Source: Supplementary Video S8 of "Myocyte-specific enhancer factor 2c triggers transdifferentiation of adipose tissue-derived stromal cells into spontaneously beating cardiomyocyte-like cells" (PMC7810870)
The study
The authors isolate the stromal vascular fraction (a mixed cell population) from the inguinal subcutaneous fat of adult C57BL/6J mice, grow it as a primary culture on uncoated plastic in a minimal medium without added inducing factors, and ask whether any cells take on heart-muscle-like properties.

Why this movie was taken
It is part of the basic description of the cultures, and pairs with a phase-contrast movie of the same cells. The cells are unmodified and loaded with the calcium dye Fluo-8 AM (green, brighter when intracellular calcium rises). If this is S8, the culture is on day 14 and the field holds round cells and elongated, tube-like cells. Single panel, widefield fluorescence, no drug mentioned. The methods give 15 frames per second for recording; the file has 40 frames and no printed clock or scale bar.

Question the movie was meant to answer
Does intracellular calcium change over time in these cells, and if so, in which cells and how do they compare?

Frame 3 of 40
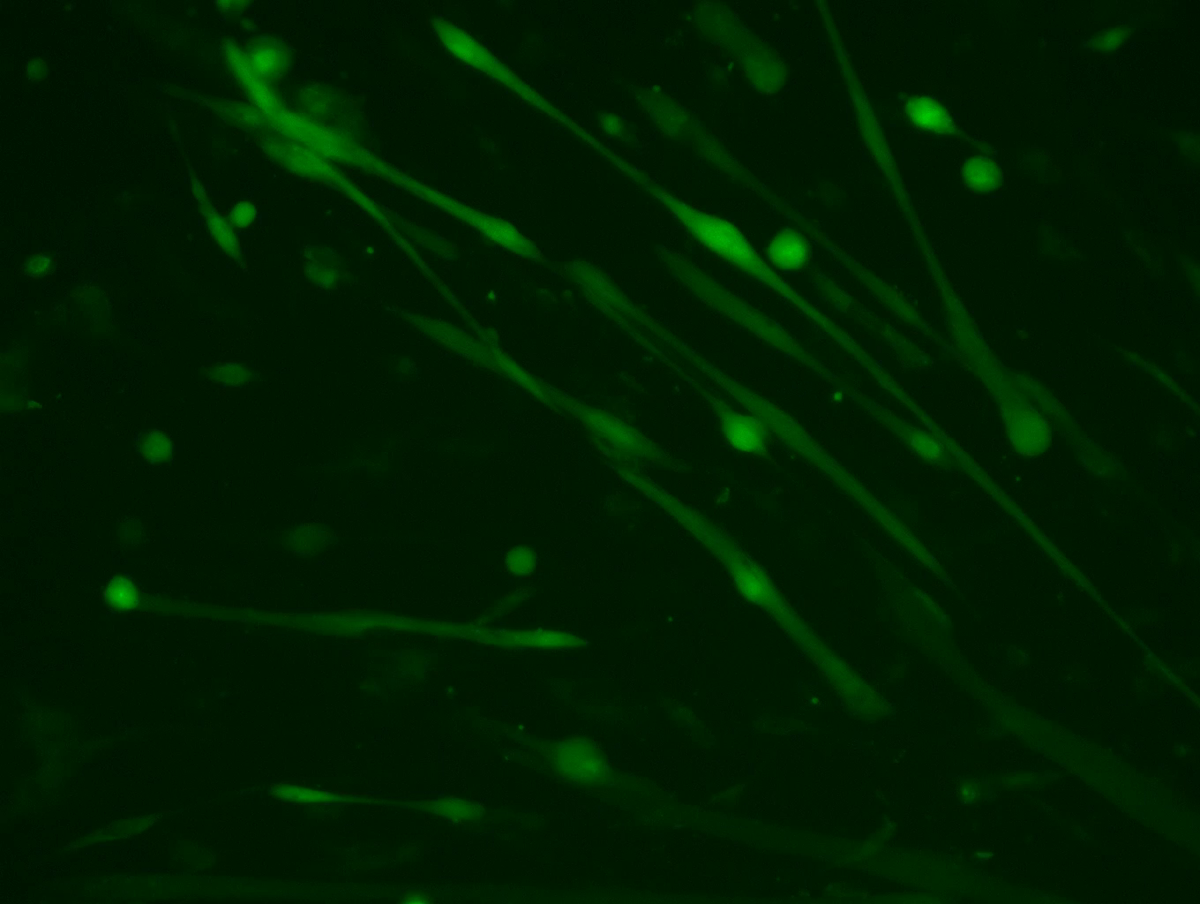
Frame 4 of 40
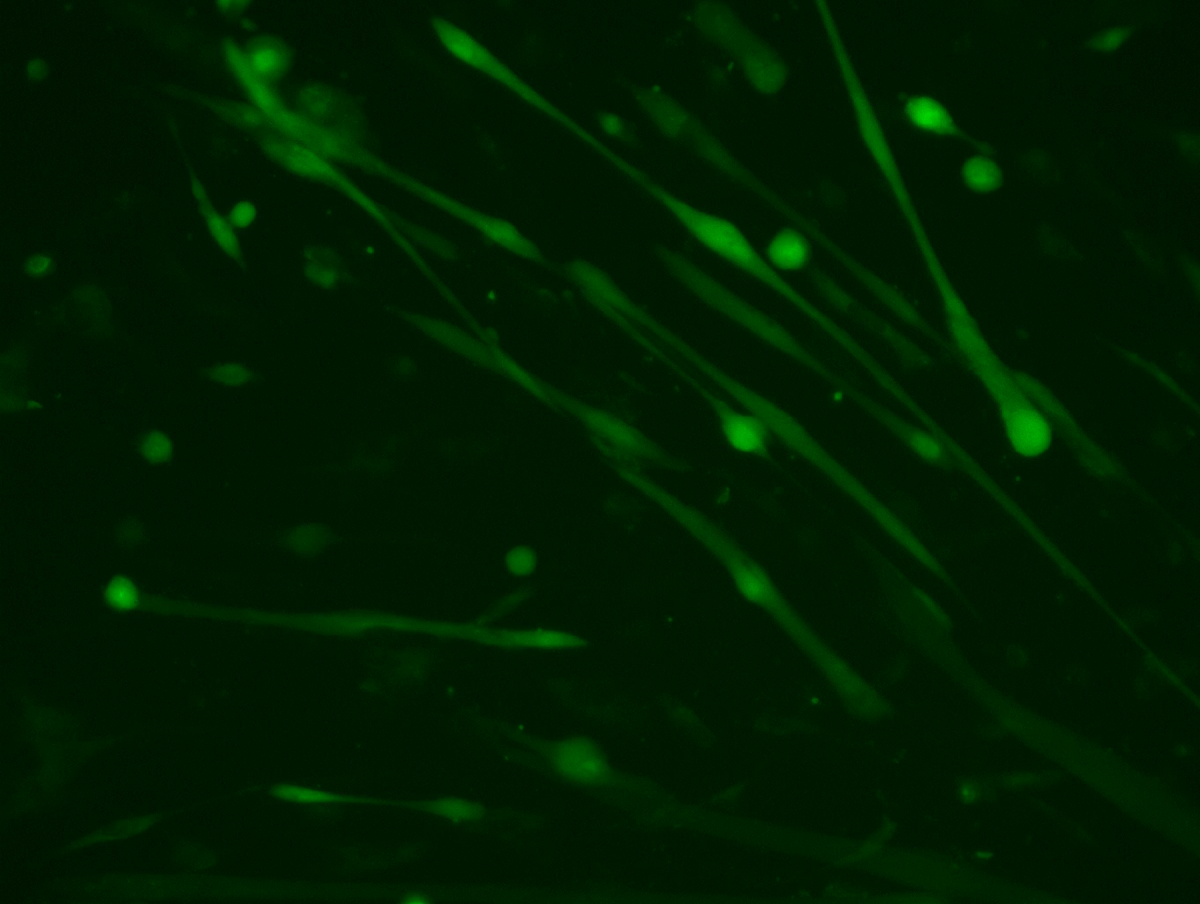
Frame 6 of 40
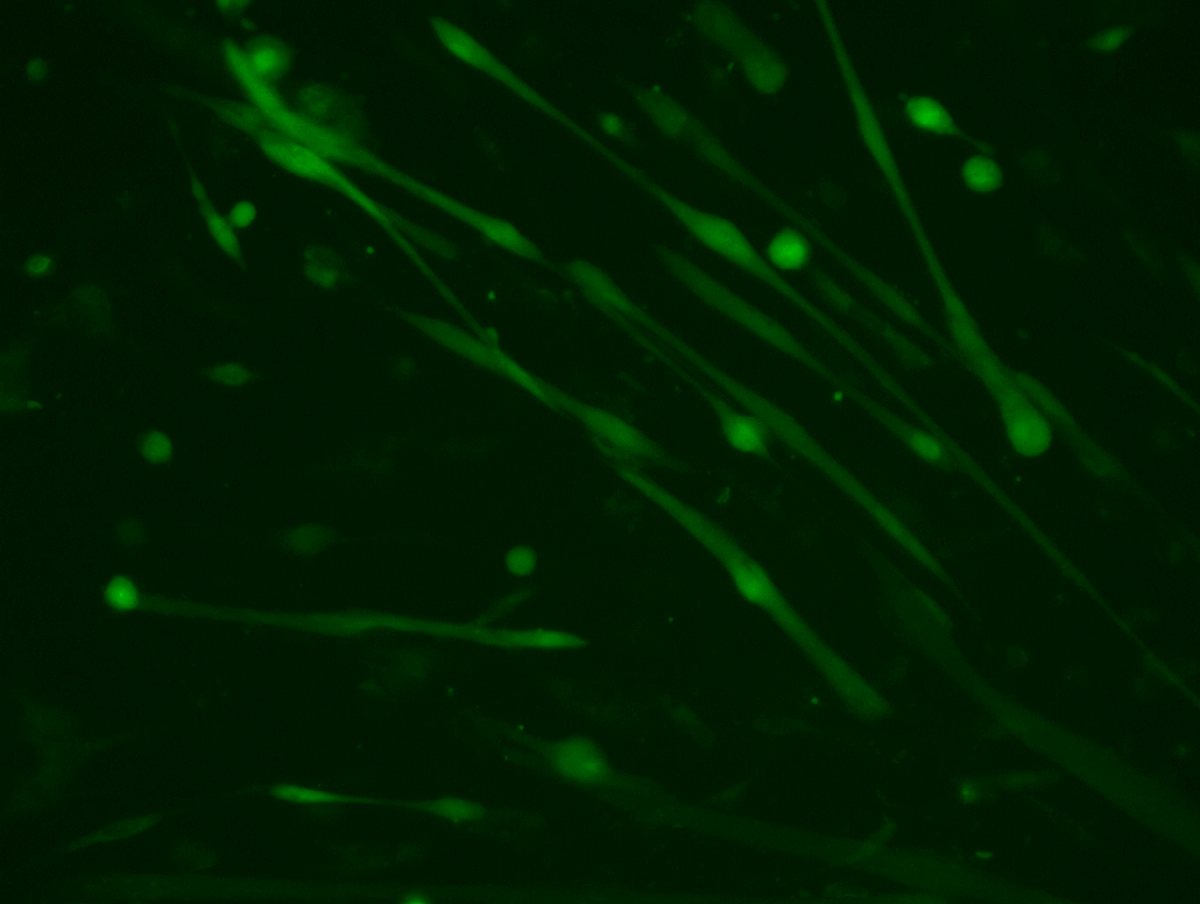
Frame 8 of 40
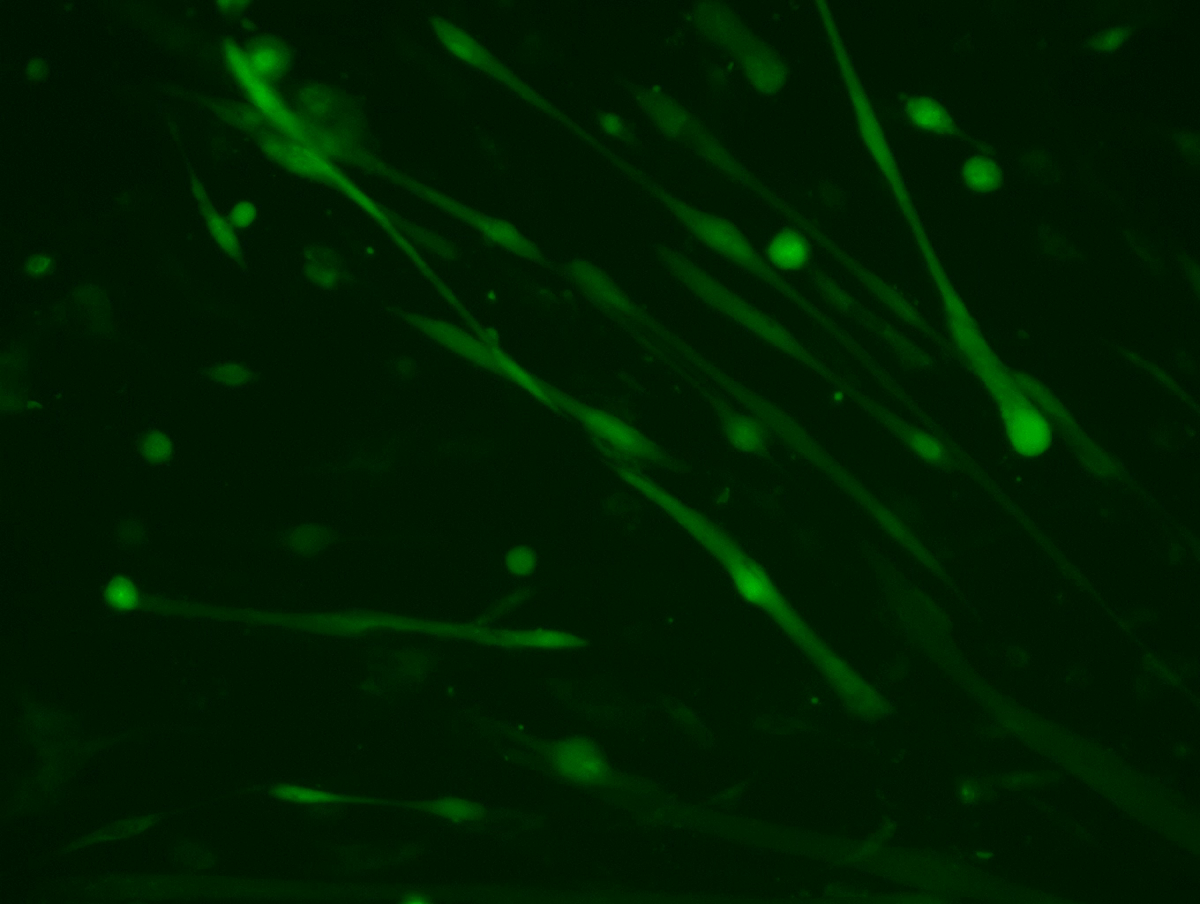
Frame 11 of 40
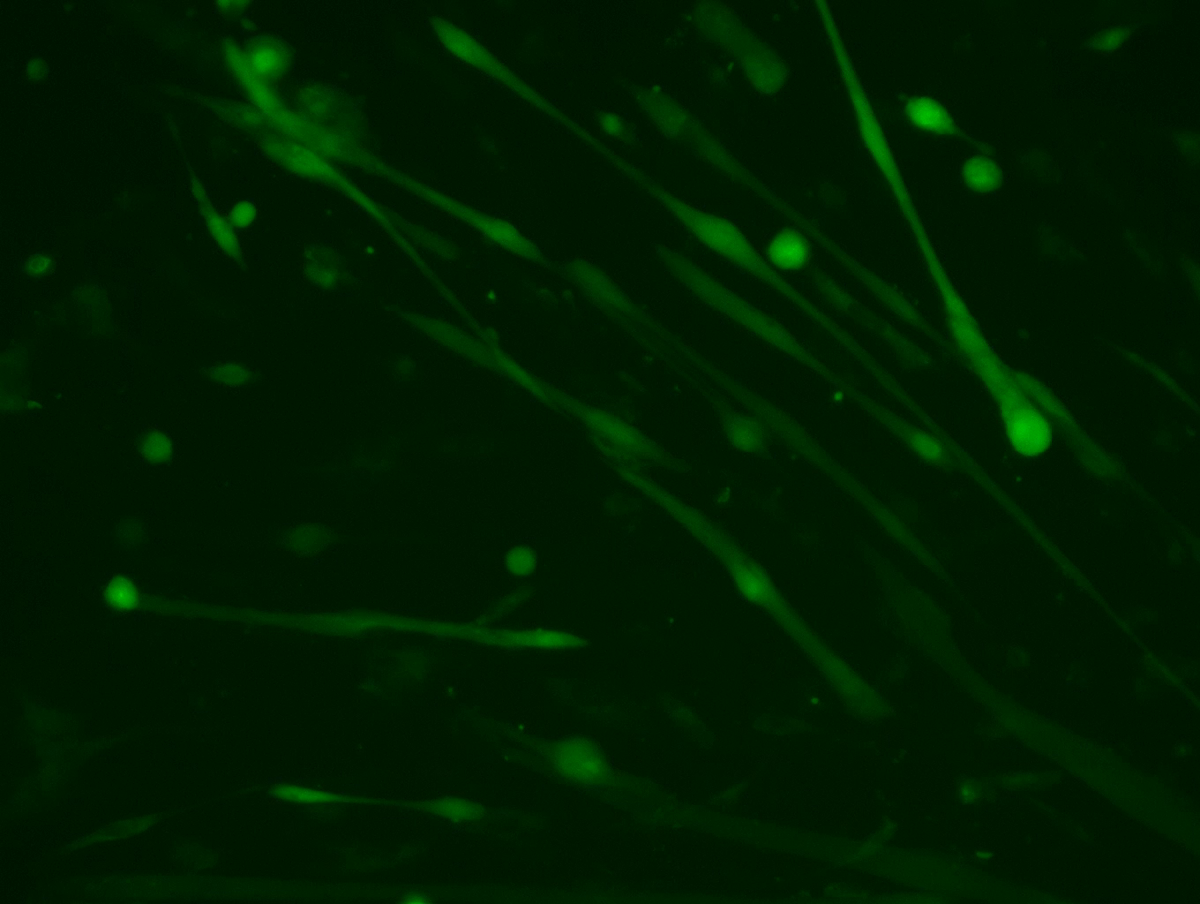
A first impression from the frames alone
The chain skips every third cluster-tube beat, after a longer delay: a Wenckebach-like 3:2 pattern. The notes read the tube-chain link as intermittent, but the listed onsets show order. The tube fires at about frames 3, 6, 10, 13, 17, 19, 22, 26, 29, 32, 36 and 38. The chain fires at about 6, 13, 18, 22, 27, 32 and 37. From frame 13 on, the same sequence occurs three times: same frame (13, 22, 32), then one frame late (18 after 17, 27 after 26, 37 after 36), then no chain response (19, 29, 38). A lengthening delay followed by a dropped beat is known from cardiac tissue, where a poorly coupled follower is driven too fast for its recovery. Before frame 13 the chain skips alternate tube beats (3 and 10 unanswered, 6 and 13 answered), which would fit 2:1 block easing into 3:2. The main alternative is two independent pacemakers with periods of about 3.2 and 4.8 frames, which would give nearly the same sequence; the chain's even 5, 4, 5, 5, 5 spacing suits that. One-frame delays are also at the limit of sampling.

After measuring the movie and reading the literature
Skipped beats between neighbouring cells, Wenckebach not shown
In a day-14 culture of fat-derived beating cells, one cell chain beats less often than its neighbour and in two response sizes; a second movie of the same cells hints at a weak link between them, but the proposed heart-block pattern of lengthening delay then a missed beat is not shown.

Three things go against the first reader first. No experiment here tests cause. The calcium movie does not show that tube and chain are linked at all: 4 of 7 chain onsets share a frame with a tube beat, but so do 8 of 28 onsets of other cells, a difference chance can give, and the chain shows no preferred moment in the tube's cycle. And the 3:2 order does not return in the companion movie.

What is seen is clear. All 12 tube and 7 chain firings exist, on a flat background. Labelled by whole frames, 'same frame, late, none' occurs three times. Between frames, however, 'same' means from 0.4 after the tube to 0.1 before it, and 'late' means 1.3 to 1.6 frames. Two unrelated rhythms of suitable period give the same labels in 6 to 25% of simulations.

The companion phase-contrast movie shows the same cells contracting. All 4 chain contractions fall within a frame of a tube contraction, while 3 other tube contractions leave the chain without a step. A check made afterwards weakened this: at the first of the four, distant cells moved too, so it may be a field-wide disturbance, and 1 of 2 contractions of another tube also coincides with the tube. With the doubtful event removed, 3 of 3 still coincide, with chance probabilities of 0.3 to 3%. That favours, without proving, a weak link in this one pair. The link could be mechanical: the chain's upper end is tugged at all six tube beats measured, three answered and three not.

If the tube's rate was the same in both movies, an inference, the calcium movie's late beats lag by 0.4-0.5 s, far more than the lags in the contraction movie. They are more simply the chain's own beats.

One feature is new to this scan. Chain calcium events have two sizes, 4 full and 3 half, and the 6 with a known preceding rest separate completely: half after 4.0-4.9 frames, full after at least 5.05. The contraction movie's one half-size event follows the shortest measured rest. Whether full events are two close spikes or one better-recovered spike is untested.

The paper reports day-14 oscillation and day-28 synchrony, with connexin 43 shown at day 28; none of its text, figures or legends that I examined describes skipping or half-size events. Independent firing in young fat-derived cells is known, as are intermittent synchrony and conduction failure through weak links.

Verdict: firings confirmed; Wenckebach reading not supported; weak intermittent link about even odds. Longer, faster recording with gap-junction block, and separately with contraction blocked, would decide.

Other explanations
1) Independent pacemakers near 3:2 (about 35%). For: S8 tests above; strict periods 3.2 and 4.8 give the label run in 25% of random starts, jittered ones in 6%; other cells also coincide by chance. Against: 3 of 3 usable S7 coincidences.
2) A common driver, such as another cell or a field-wide disturbance (about 10%). For: frame 15-16 of S7; the cluster's belly cell fires with chain events 6 and 32 in S8. Against: it misses chain events 13, 22, 27 and 37.
3) True Wenckebach conduction, S8 (about 5%): delays too long, and level or leading chain beats.
4) Motion or bleed-through artefact: low; chain calcium rises far from the tube, and tube beats alone give only small passive chain deflections (spindle patch 2.6 and 2.8 times median at 50 and 89, opposite in direction).
Within the linked reading, electrical and mechanical links are not separated: the chain's upper end was pulled 0.57-0.86 px at all six tube beats measured, three answered and three not.
Half-size events: single versus double spikes (about 55%) or graded recovery (about 45%); untested.

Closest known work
Nearest: PMC5290532 (opened, passages). Rat fat SVF-derived beating cells: two-week calcium waves of round and elongated cells are independent, with fluctuating rhythm. Same: cell source, stage, unsynchronised firing. Left as new: two response sizes in one chain and a possible intermittent link, in one field.
PMC3123623 (opened, passages): cardiomyocytes joined by fibroblasts lose and regain synchrony; delays under 0.1 ms direct, 11 ms through two fibroblasts. Same: intermittent synchrony. Differs: heart cells, electrodes.
PMC12740972 (opened, passages): review of ventricular cell pairs; higher junctional resistance gives delay, then block; simulated 2:1 and 4:1 activation. Same: general mechanism. Differs: controlled pairs.
PMC5095645 (opened, passages): electrically interconnected cultured myotubes with subthreshold potentials from neighbours. Same: partial coupling of elongated cells. Differs: skeletal.
PMC8313529, PMC8178324, PMC9541716: not opened, search results only.

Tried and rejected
Phase clustering in S8: none. Coincidence in S8: model-dependent, and not above other cells. S7 coincidence of all four events: weakened, because distant cells moved at 15-16; recomputed with three. S7 absolute lags: dropped, they change with threshold and patch, 0.33 to 2.17 frames for the frame-35 event; 8-13 of 120 transitions in the tube and chain patches are nearly still, so compression may blur timing. S9: 37 samples, no delays measurable. S2: no beat peaks above noise in 14 tiles. Chain beats advancing the tube (intervals 2.57, 3.08, 2.21): n = 3, post hoc, not claimed.

